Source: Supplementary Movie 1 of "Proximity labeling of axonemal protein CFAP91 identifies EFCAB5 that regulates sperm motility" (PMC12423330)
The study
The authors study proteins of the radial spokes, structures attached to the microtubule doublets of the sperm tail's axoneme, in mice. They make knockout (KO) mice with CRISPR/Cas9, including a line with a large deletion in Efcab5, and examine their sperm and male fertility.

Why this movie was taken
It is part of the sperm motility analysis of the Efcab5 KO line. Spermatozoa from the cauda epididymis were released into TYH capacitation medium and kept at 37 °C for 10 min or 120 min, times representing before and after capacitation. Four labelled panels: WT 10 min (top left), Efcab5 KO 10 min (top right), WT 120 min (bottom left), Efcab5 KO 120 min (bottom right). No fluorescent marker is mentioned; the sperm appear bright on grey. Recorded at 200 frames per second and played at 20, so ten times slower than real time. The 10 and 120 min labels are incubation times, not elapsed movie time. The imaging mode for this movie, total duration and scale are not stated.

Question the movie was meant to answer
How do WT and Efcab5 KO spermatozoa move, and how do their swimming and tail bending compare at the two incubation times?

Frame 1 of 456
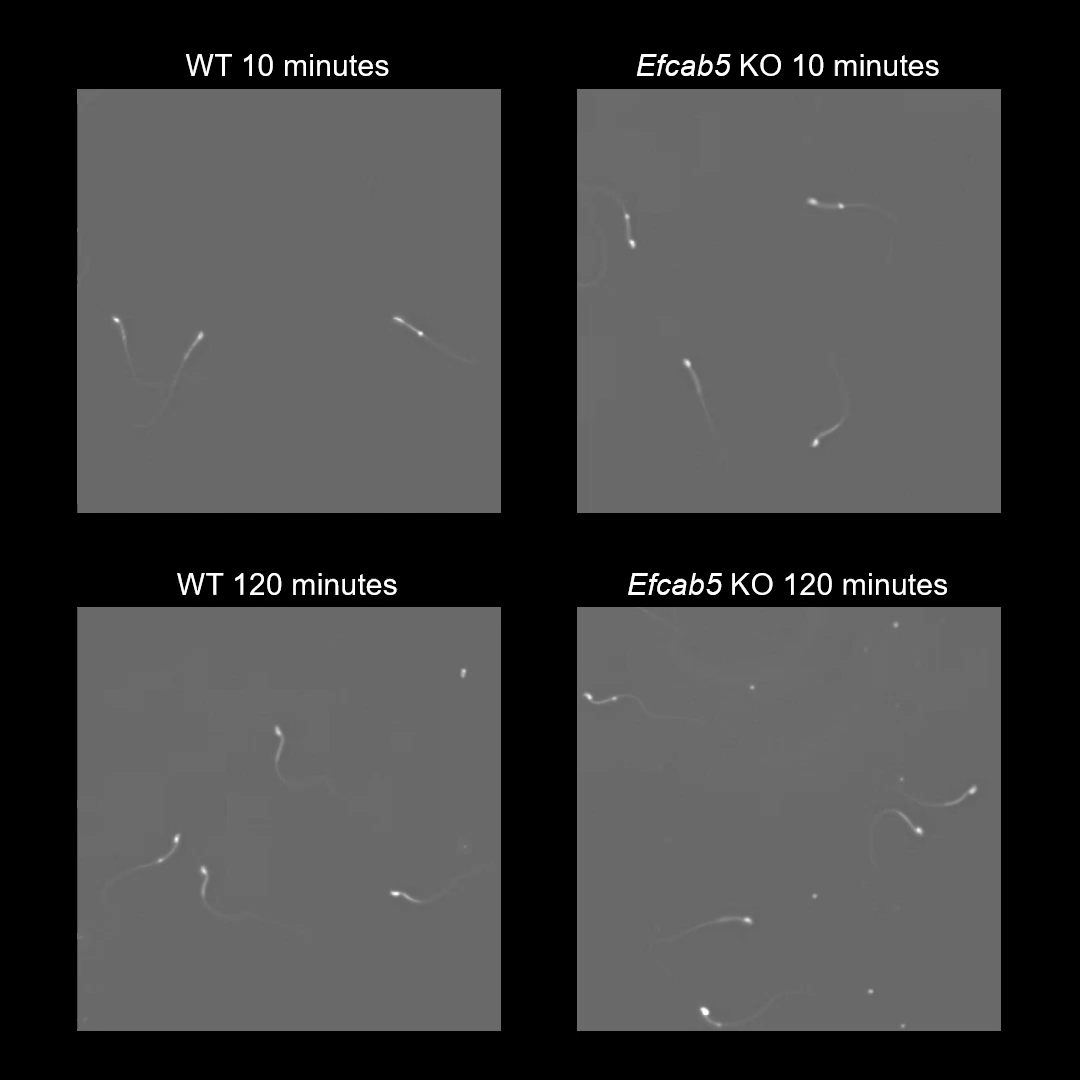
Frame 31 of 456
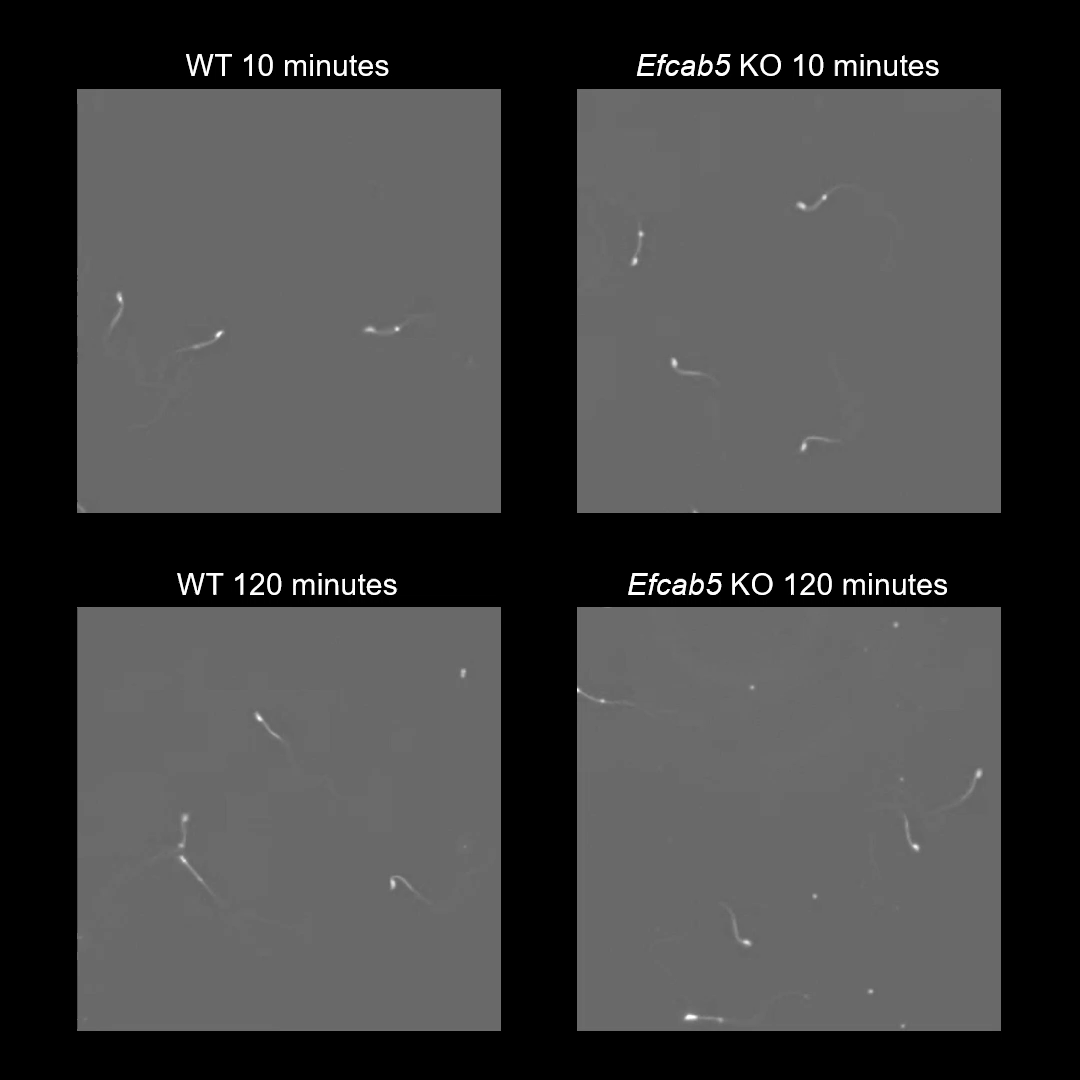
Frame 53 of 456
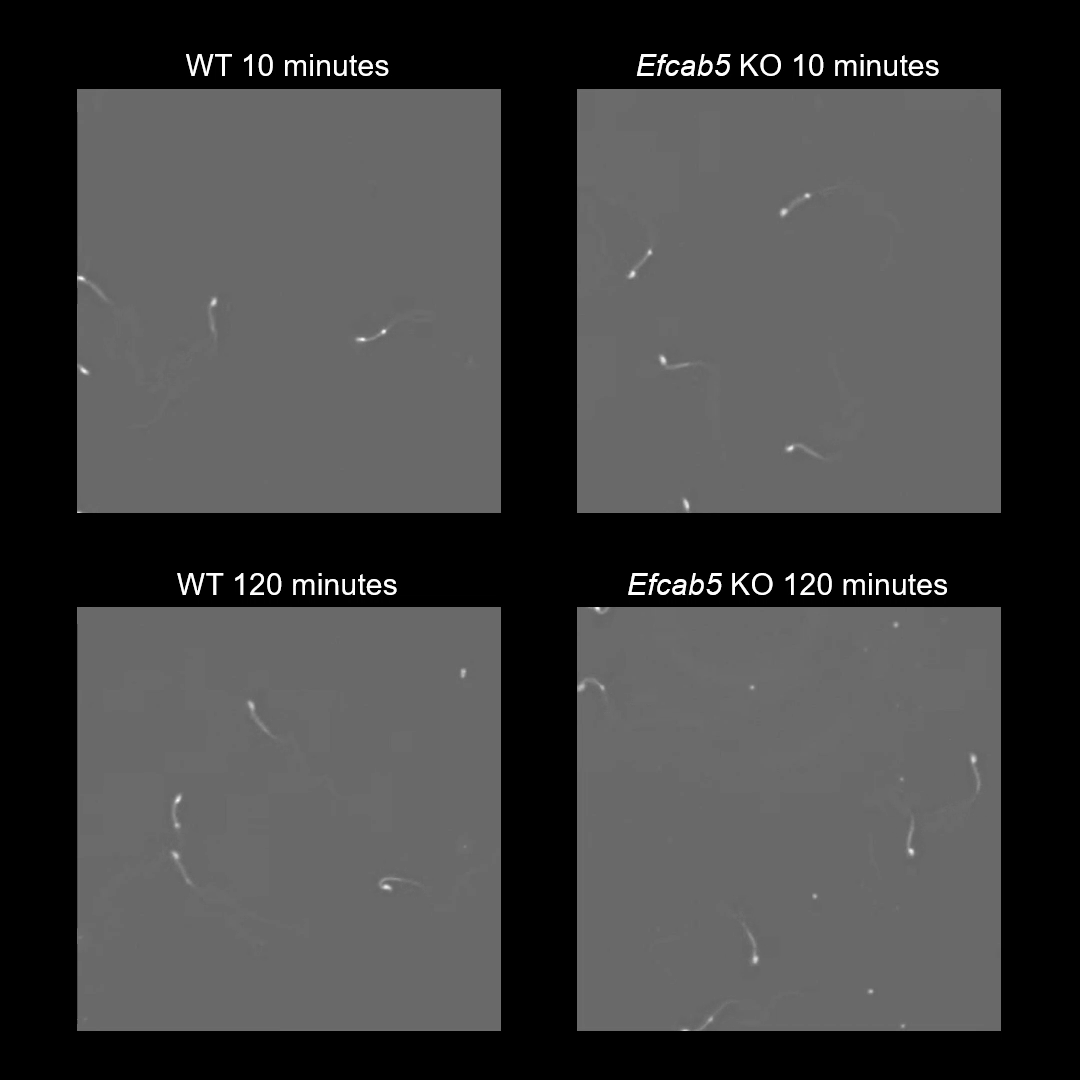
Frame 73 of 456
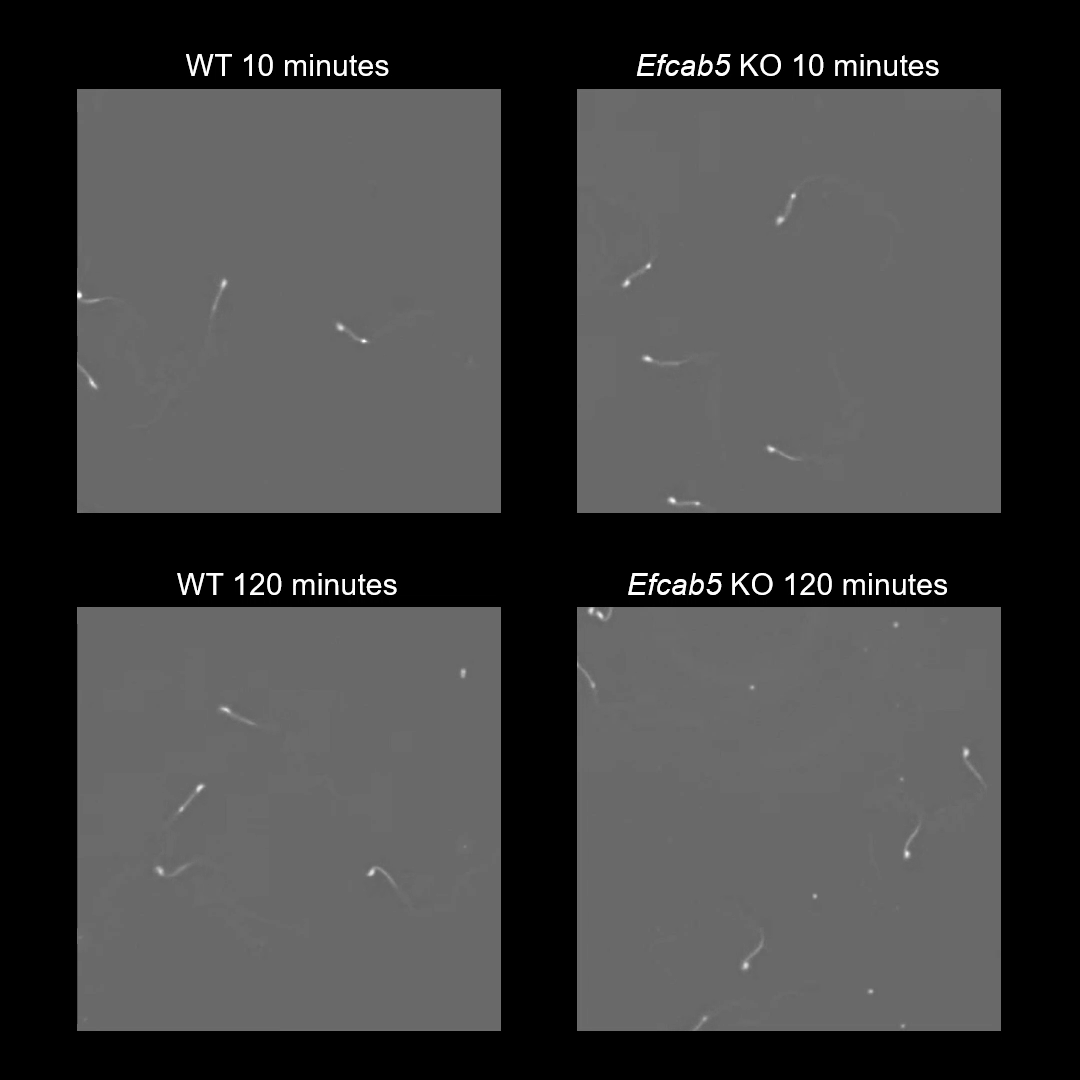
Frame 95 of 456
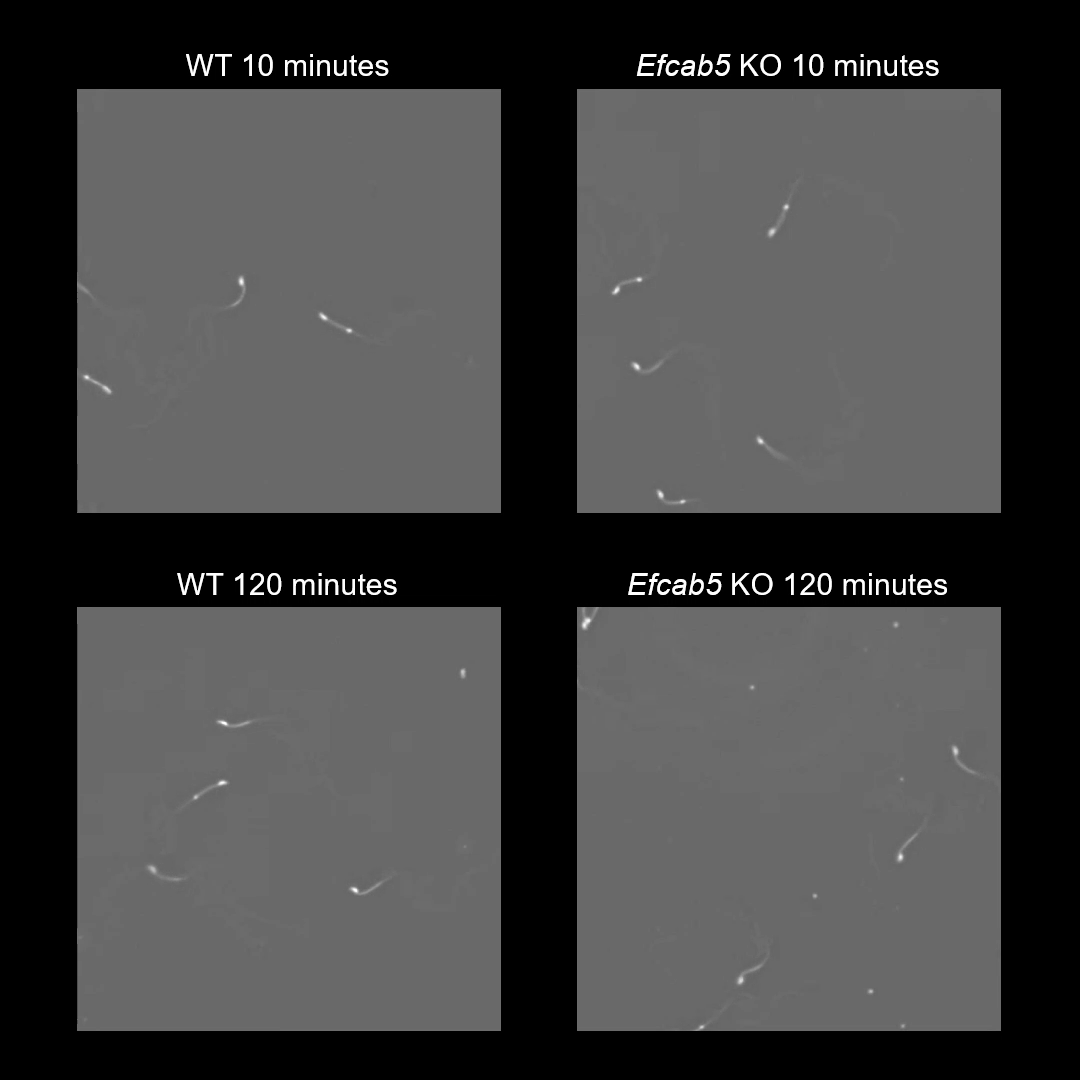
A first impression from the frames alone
Circles of clearly different size are completed in nearly the same time, about 1 s. Seen: the edge-most cell and its neighbour are back near their frame-1 positions and poses at about frames 289-325, and the lower swimmer by about 312-325. Judged by eye, the circles differ up to about twofold in diameter, with the neighbour's smallest and the lower swimmer's largest. The two near the edge run in opposite senses. With beats of roughly 15-18 Hz this is a similar turn per beat in all three, while forward speed differs. Inference: the turning rate may be set by a fairly uniform static bend bias in the axoneme, separate from thrust, which varies between cells. If poor thrust alone caused the circling, slower cells need not share a turning rate. The circle centres barely drift, as expected of a stable planar beat.

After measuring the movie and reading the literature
Mutant sperm circle at matching rates, perhaps by chance
Three mutant mouse sperm in one field swim circles that differ twofold in size yet each takes about one second, but five mutant sperm filmed earlier in incubation do not share a turning rate, so the match does not show a fixed built-in turn in the tail.

What cannot be settled comes first: three cells of one field cannot tell a chance match from a shared state, and the cause of the turn was not tested.

The observation is real. After removing repeated frames (305 images, 1.52 s), 3 of 3 freely circling Efcab5 KO sperm at 120 min follow closed circles of radius 18, 24 and 36 px at 0.96, 1.00 and 0.91 turns per second. The two near the edge turn in opposite senses. All beat near 17.5 Hz by spectrum, so turn per beat is 18-20° while path speed runs from 114 to 207 px/s. Counting peaks gives 19.6 Hz for the neighbour.

The interpretation does not follow. Five KO sperm at 10 min also circle, at 0.55 to 0.80 turns per second. Among the fully tracked ones the smallest circle turns fastest and path speed is the steadier quantity. Turn per beat is 8-12°, about half that at 120 min, though proximal bend is similar or larger. So proximal bend does not fix the turn per beat across these cells. Whether the three 120 min cells share one bend is unclear: tail tracing says no (15-29°), ring sampling says nearly (10-13°). Distal bend could not be measured. Static mean curvature is also expected to set path radius rather than period, the relation cited for mouse and bull sperm. With the 10 min spread, three cells match this well in 5-8% of draws, before allowing for choosing the quantity afterwards.

The circling itself has a plain account. In six KO cells the mean bend keeps its sign in 24 or 25 of 25 beat-long windows; in nine WT tracks (about seven cells) it does so in only 0.44-0.68 of windows. In 7 of 7 KO circlers measured the bend points outside the orbit. KO cells here keep one side and circle, WT cells switch sides and progress. That this is lost rolling is inferred, as the hook was not resolved. Mouse sperm that do not roll are known to circle in both senses, and Ttc6 KO sperm circle too.

The source paper reports lower VSL and VAP and no α-angle rise. No circling, turning rate or rolling was found in the text read, Fig. 7, Supplementary Figs 7-8 or the searched supplements.

A slower beat with a larger turn per beat at 120 min is a lead from three cells against five; some early cells also carry a second bright spot that may mark immaturity.

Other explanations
1. A common state at 120 min with shared beat rate and turn per beat, about 20%. For: 3 of 3 cells beat slower (about 17.5 Hz by spectrum, against 20-30 Hz at 10 min) and turn about twice as far per beat. Against: one field, number of males unknown; some 10 min cells carry a second bright spot about 26-27 px behind the head and none of the three does, though two of the fully tracked 10 min cells lack it too.

2. Uniform static bend bias setting turn per beat (the reader's idea), about 10%. For: 18-20° in 3 of 3 cells; by ring sampling their mean proximal bend is fairly similar (10.9, 12.9, 10.2°). Against: by tail tracing it differs (20, 29, 15°); 10 min cells with similar or larger proximal bend (10.7, 15.1, 17.2°) turn only 8-12° per beat; and a static mean curvature is expected to set path radius rather than period. The two bend measures disagree on size, and only the first 25-35 px of tail is measurable, so distal bias is untested.

3. Coupling of the two counter-rotating neighbours, under 5%. Their beats drift 2.9 cycles apart (locking 0.52, against 0.42-0.47 with the distant cell), and the distant cell shares the period. Coupling of the orbits themselves was not tested.

4. Timing or display artefact, under 2%: repeats were removed and the match persists.

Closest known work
Nearest: PMC4354980 (opened, passages). Mouse sperm that do not roll swim in circles, left cheek clockwise and right cheek counter-clockwise in more than 50 cells; extent of beat asymmetry is called the probable determinant of circle radius, citing bull sperm. Same: side-keeping cells circling in both senses. Left as new: that side-keeping circling occurs in the Efcab5 KO, and the unproven equal period.
PMC10453820 (opened, passages): Ttc6 KO mouse sperm swim mostly in circles, WT in ribbon paths; cites circling in Tcte1 KO. Same phenotype class, other gene.
PMC5680276 (opened, passages): tethered human sperm rotate at 0-0.5 Hz, rate set by a second harmonic of the beat; an alternative to static bias not tested here.
PMC10721216 (opened, passages): Lrrc23 (RS3) mutant; trajectories shown, no circling text found.
PMC8249298 (abstract only): planar asymmetric beat gives a circular path.
PMC12423330: source.

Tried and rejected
Repeated frames as cause: removed, match persists. Beat locking between neighbours: not found. Mean bend proportional to path curvature: seen by tail tracing in 3 cells (20, 29, 15° for 1000/radius 41, 56, 28) but only a 1.3-fold spread by ring sampling, so not claimed. First-draft count of five WT cells per time point was tracks, not cells; corrected. Rear bright spots of two-spot cells gave bends near zero or of either sign and were not counted as heads; for the cell at the bottom edge no frames were usable for the leading spot. Tracks at 120 min of attached or clumped objects (about 0.35 rev/s) excluded. No scale given, so lengths are in pixels.

